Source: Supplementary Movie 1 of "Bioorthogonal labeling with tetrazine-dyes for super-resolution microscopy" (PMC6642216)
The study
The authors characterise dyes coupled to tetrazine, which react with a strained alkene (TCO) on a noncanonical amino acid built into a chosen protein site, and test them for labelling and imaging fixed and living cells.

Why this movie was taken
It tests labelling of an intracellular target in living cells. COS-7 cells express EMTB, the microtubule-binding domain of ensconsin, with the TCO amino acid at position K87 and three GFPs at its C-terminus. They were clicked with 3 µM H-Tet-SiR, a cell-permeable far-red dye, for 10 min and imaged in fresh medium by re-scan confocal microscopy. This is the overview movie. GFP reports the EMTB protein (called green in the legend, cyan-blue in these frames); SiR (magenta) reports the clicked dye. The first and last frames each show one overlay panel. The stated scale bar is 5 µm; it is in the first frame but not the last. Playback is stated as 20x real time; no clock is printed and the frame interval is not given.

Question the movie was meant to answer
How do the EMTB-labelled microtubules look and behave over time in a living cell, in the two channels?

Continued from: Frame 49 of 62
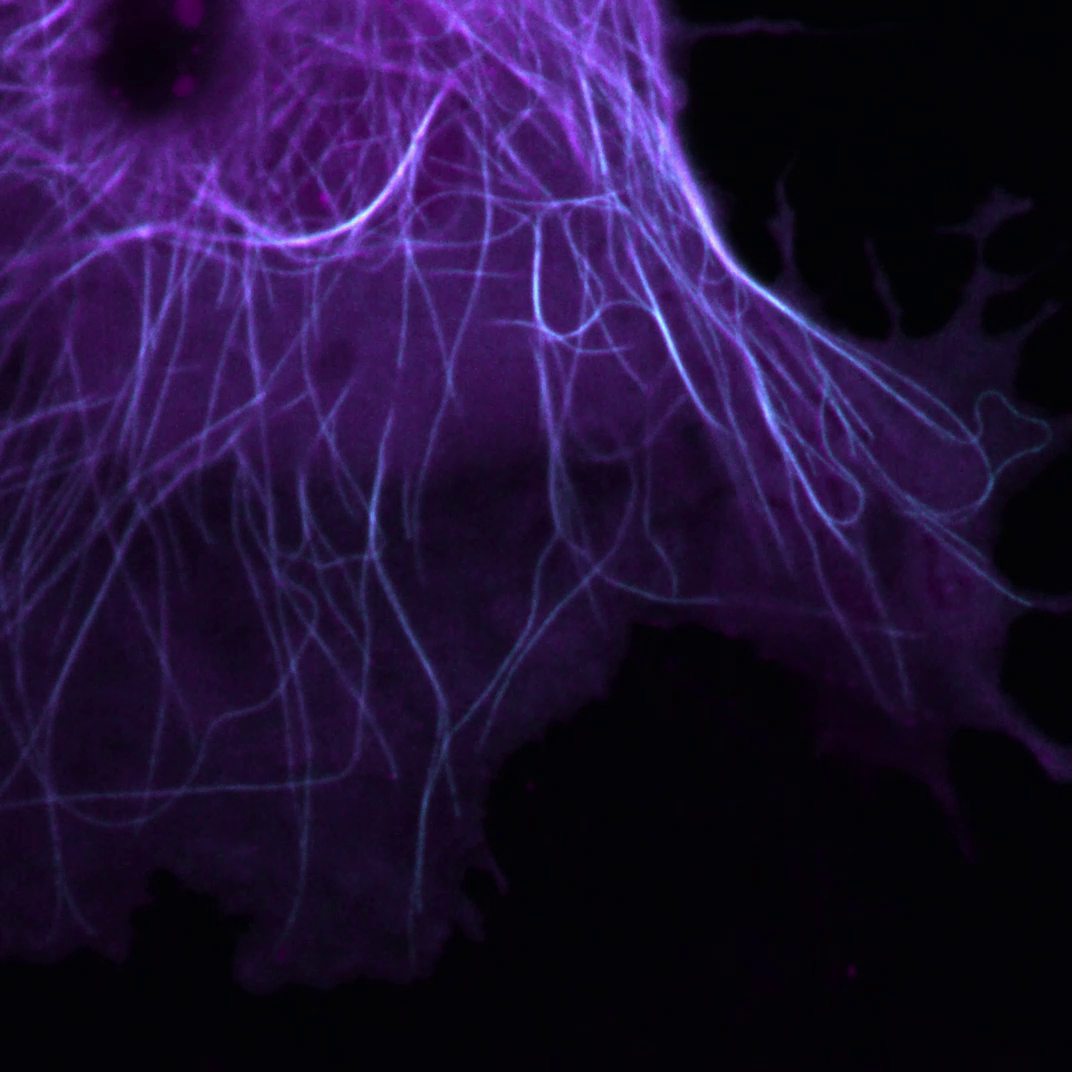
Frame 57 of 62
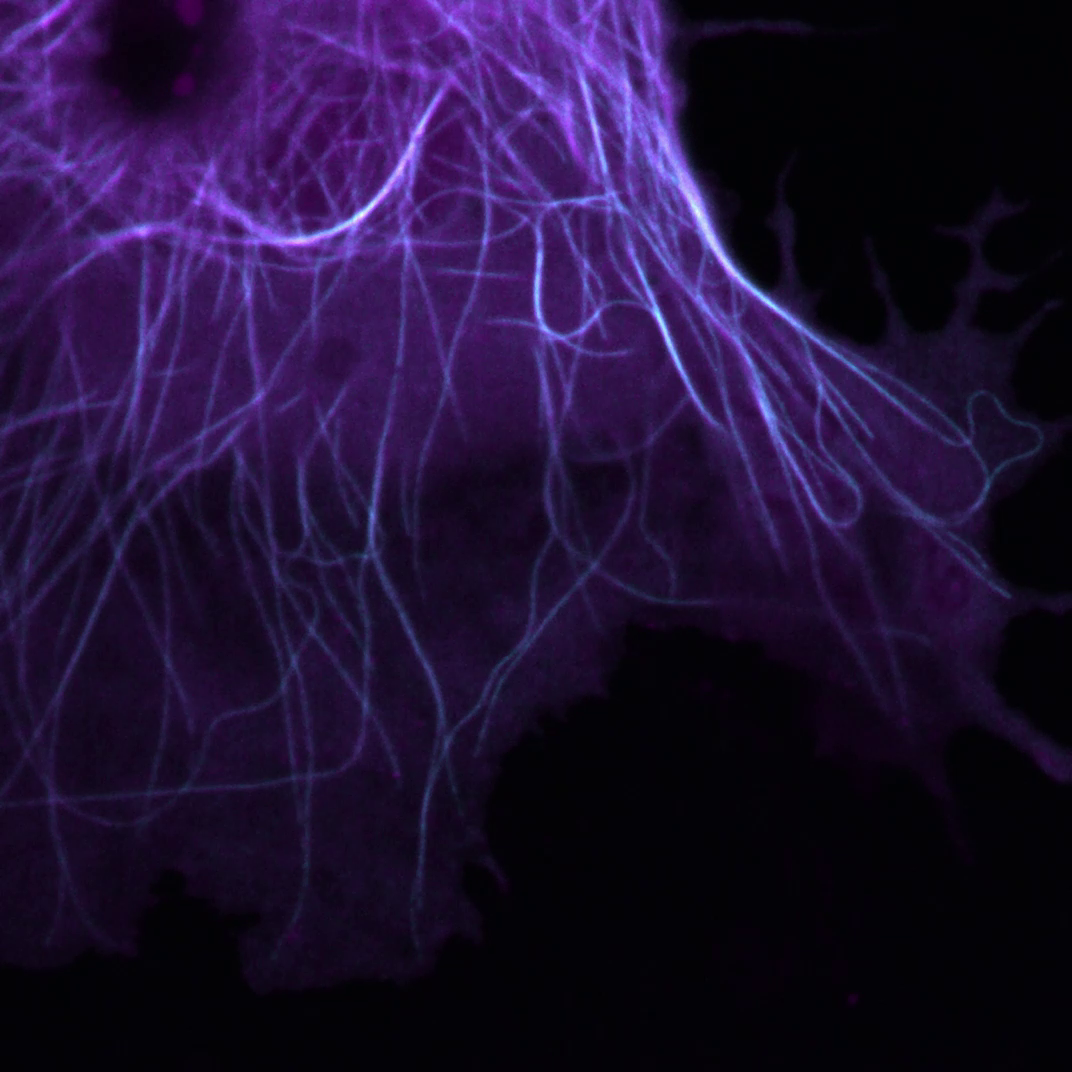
Shortening and growth continue side by side as the network is carried slightly inward. The microtubule along the lower side of the hook had entered a slender protrusion at the far edge of the right lobe; its outer stretch is now gone and it ends at the protrusion's base. The protrusion and the microtubule's inner path remain, so plus-end depolymerisation fits better than sliding. It also suggests that this protrusion does not need a continuous microtubule, probably because actin supports it. In the lower lamella, one or two ends appear to creep slightly farther toward the margin, so loss is not network-wide.

The hook moves inward and its turns sharpen without an obvious loss of length, consistent with retrograde actin flow pushing the polymer against its anchored base. The branched protrusion above it also thins, suggesting local edge retraction. The central cable and concave-edge bundle mostly hold their courses, and SiR remains with GFP on these filaments.

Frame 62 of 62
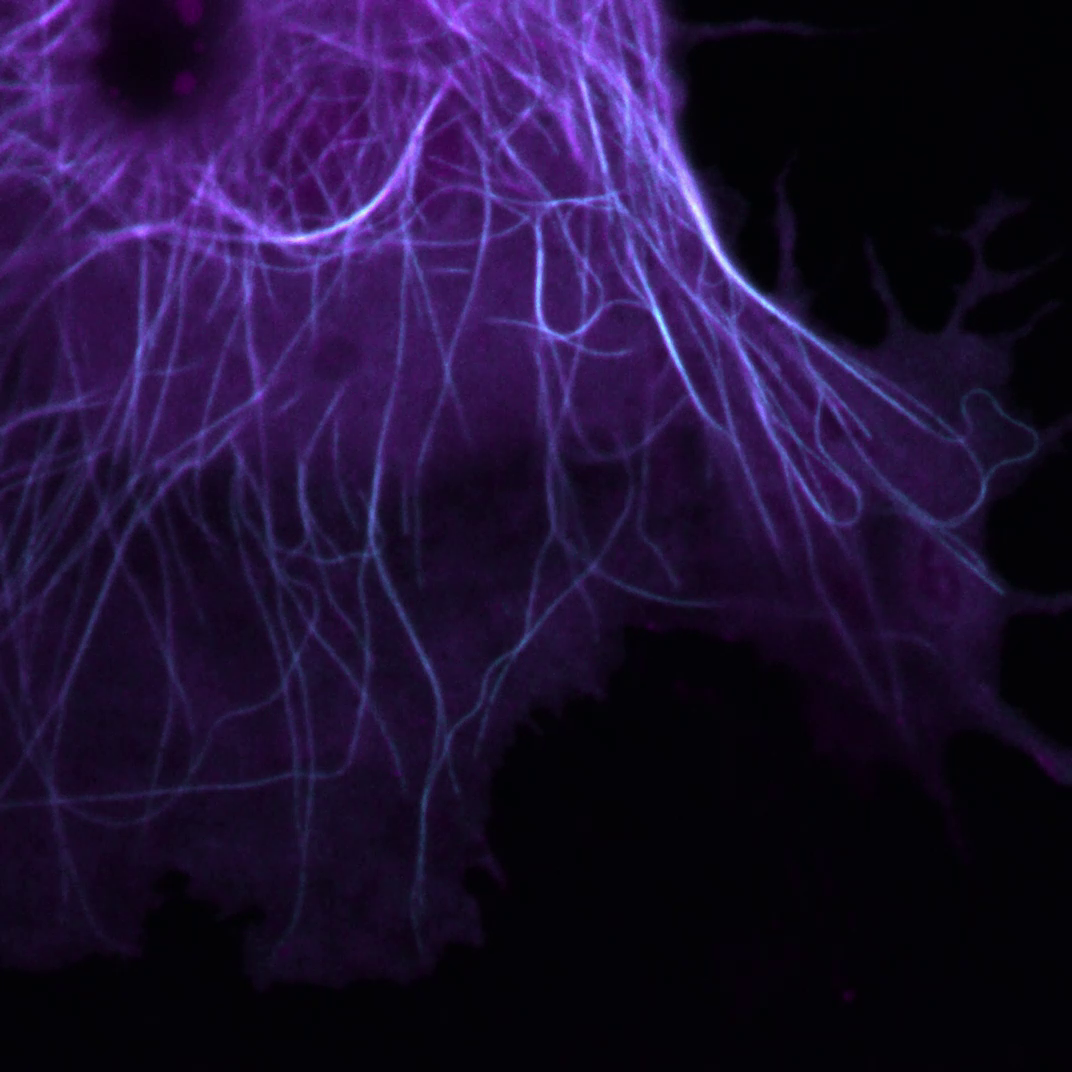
The network ends the movie still remodelling tip by tip. Inward of the looped microtubule near the concave edge, a short transverse filament loses length steadily from the end facing that edge. Its other end and neighbours barely move, so depolymerisation fits better than sliding or a passing focus change, although neither label tells us its polarity. One lower-lamella tip appears to creep toward the margin, but the gain is close to the limit of what can be followed.

At the far right, the hook, the bundled strands leading to it and the microtubule at the protrusion's base all shift inward together. That shared motion points to lobe retraction or actin flow carrying polymer, rather than separate shortening at each tip. Meanwhile a faint membrane bulge expands beside the concave edge with no visible microtubule inside, probably an actin ruffle or bleb.

The central cable holds, and SiR remains with GFP, so clicked EMTB still reports both stable bundles and dynamic ends.

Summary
EMTB coats microtubules along their walls, so GFP and clicked SiR show where polymer lies while tubulin addition and loss change its length. No frame interval is given, so times are frame numbers.

At frame 1 the COS-7 cell has a dense central mesh, thick bundles and single microtubules fanning into the lamella. Tips both grow and shorten throughout. By frame 9 a lamellar microtubule had lost about 1.7 µm and two right-lobe ends about 1.2 µm each, while others grew; mixed changes continued to 25. A transverse microtubule's inner end grew until about frame 20, then shrank 2.2 µm between 25 and 33. Shortening was prominent at 41, regrowth was visible at 49, and a microtubule had left a right-lobe protrusion by 57. Fixed inner paths favour end assembly and disassembly over sliding.

Forces also reshaped the network. The concave-edge bundle shifted inward by roughly half a micrometre, of which about 0.15 µm is drift of the whole view, and the far-right hook bent, opened and moved inward with the lobe by 62. Actomyosin tension and actin flow are the probable causes, but neither was labelled. The central cable largely held its course.

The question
The movie answers this partly. It shows clearly that clicked EMTB marks single and bundled microtubules in a living cell, with SiR and GFP following the same filaments from frame 1 to 62. It also shows that the labelled network remains dynamic: tips grow and shorten side by side (9, 17, 25), shrink widely (33, 41), are rescued (49) and bend (17, 33), while bundles persist. SiR adds a haze several times richer in SiR relative to GFP than the filaments are, and spots with no GFP, so its signal is not wholly EMTB. SiR in the lamella and central mesh falls by about 13% over the movie while GFP there hardly changes, which is probably bleaching or dye loss and does not hide the filaments.

Absolute growth and shortening rates cannot be derived without the frame interval. Without an untreated or low-expression cell, normal dynamics cannot be claimed; the EMTB domain can itself stabilise microtubules (PMC5778756). The display levels are uncalibrated, so labelling efficiency cannot be measured.

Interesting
1. The fan on the concave edge thins to two main strands as the edge moves inward (frames 25, 33, 41, 49). At least three members shorten back, while the outer two keep nearly the same spacing until about 49, so depolymerisation explains most of the thinning. I am confident of the shortening and less sure whether edge tension or EMTB bundling adds to it. Plus-end labelling, myosin inhibition and a range of EMTB levels would separate these.

2. The transverse microtubule's inner end grows toward the cell centre, then shrinks about twice as fast per frame (1-33). It is probably a plus end pointing inward from the lobe, perhaps of a microtubule that turned back at the hook. Confidence is moderate; an EB marker would show its polarity.

3. The far-right hook opens, kinks again and then moves inward with neighbouring polymer (17, 33, 62). This suggests fluctuating compression on top of actin flow or lobe retraction. I am confident of the motion and moderately confident of the explanation. Imaging actin and an adhesion marker together, or blocking flow, would test it.

4. An SiR-bright particle without GFP pauses, then runs inward along a filament (27-32). It may be a motor-driven vesicle holding trapped dye. The inward run is clear; the outward leg before it is not. Faster imaging with a lysosome marker, a no-TCO control and dynein inhibition would test it.

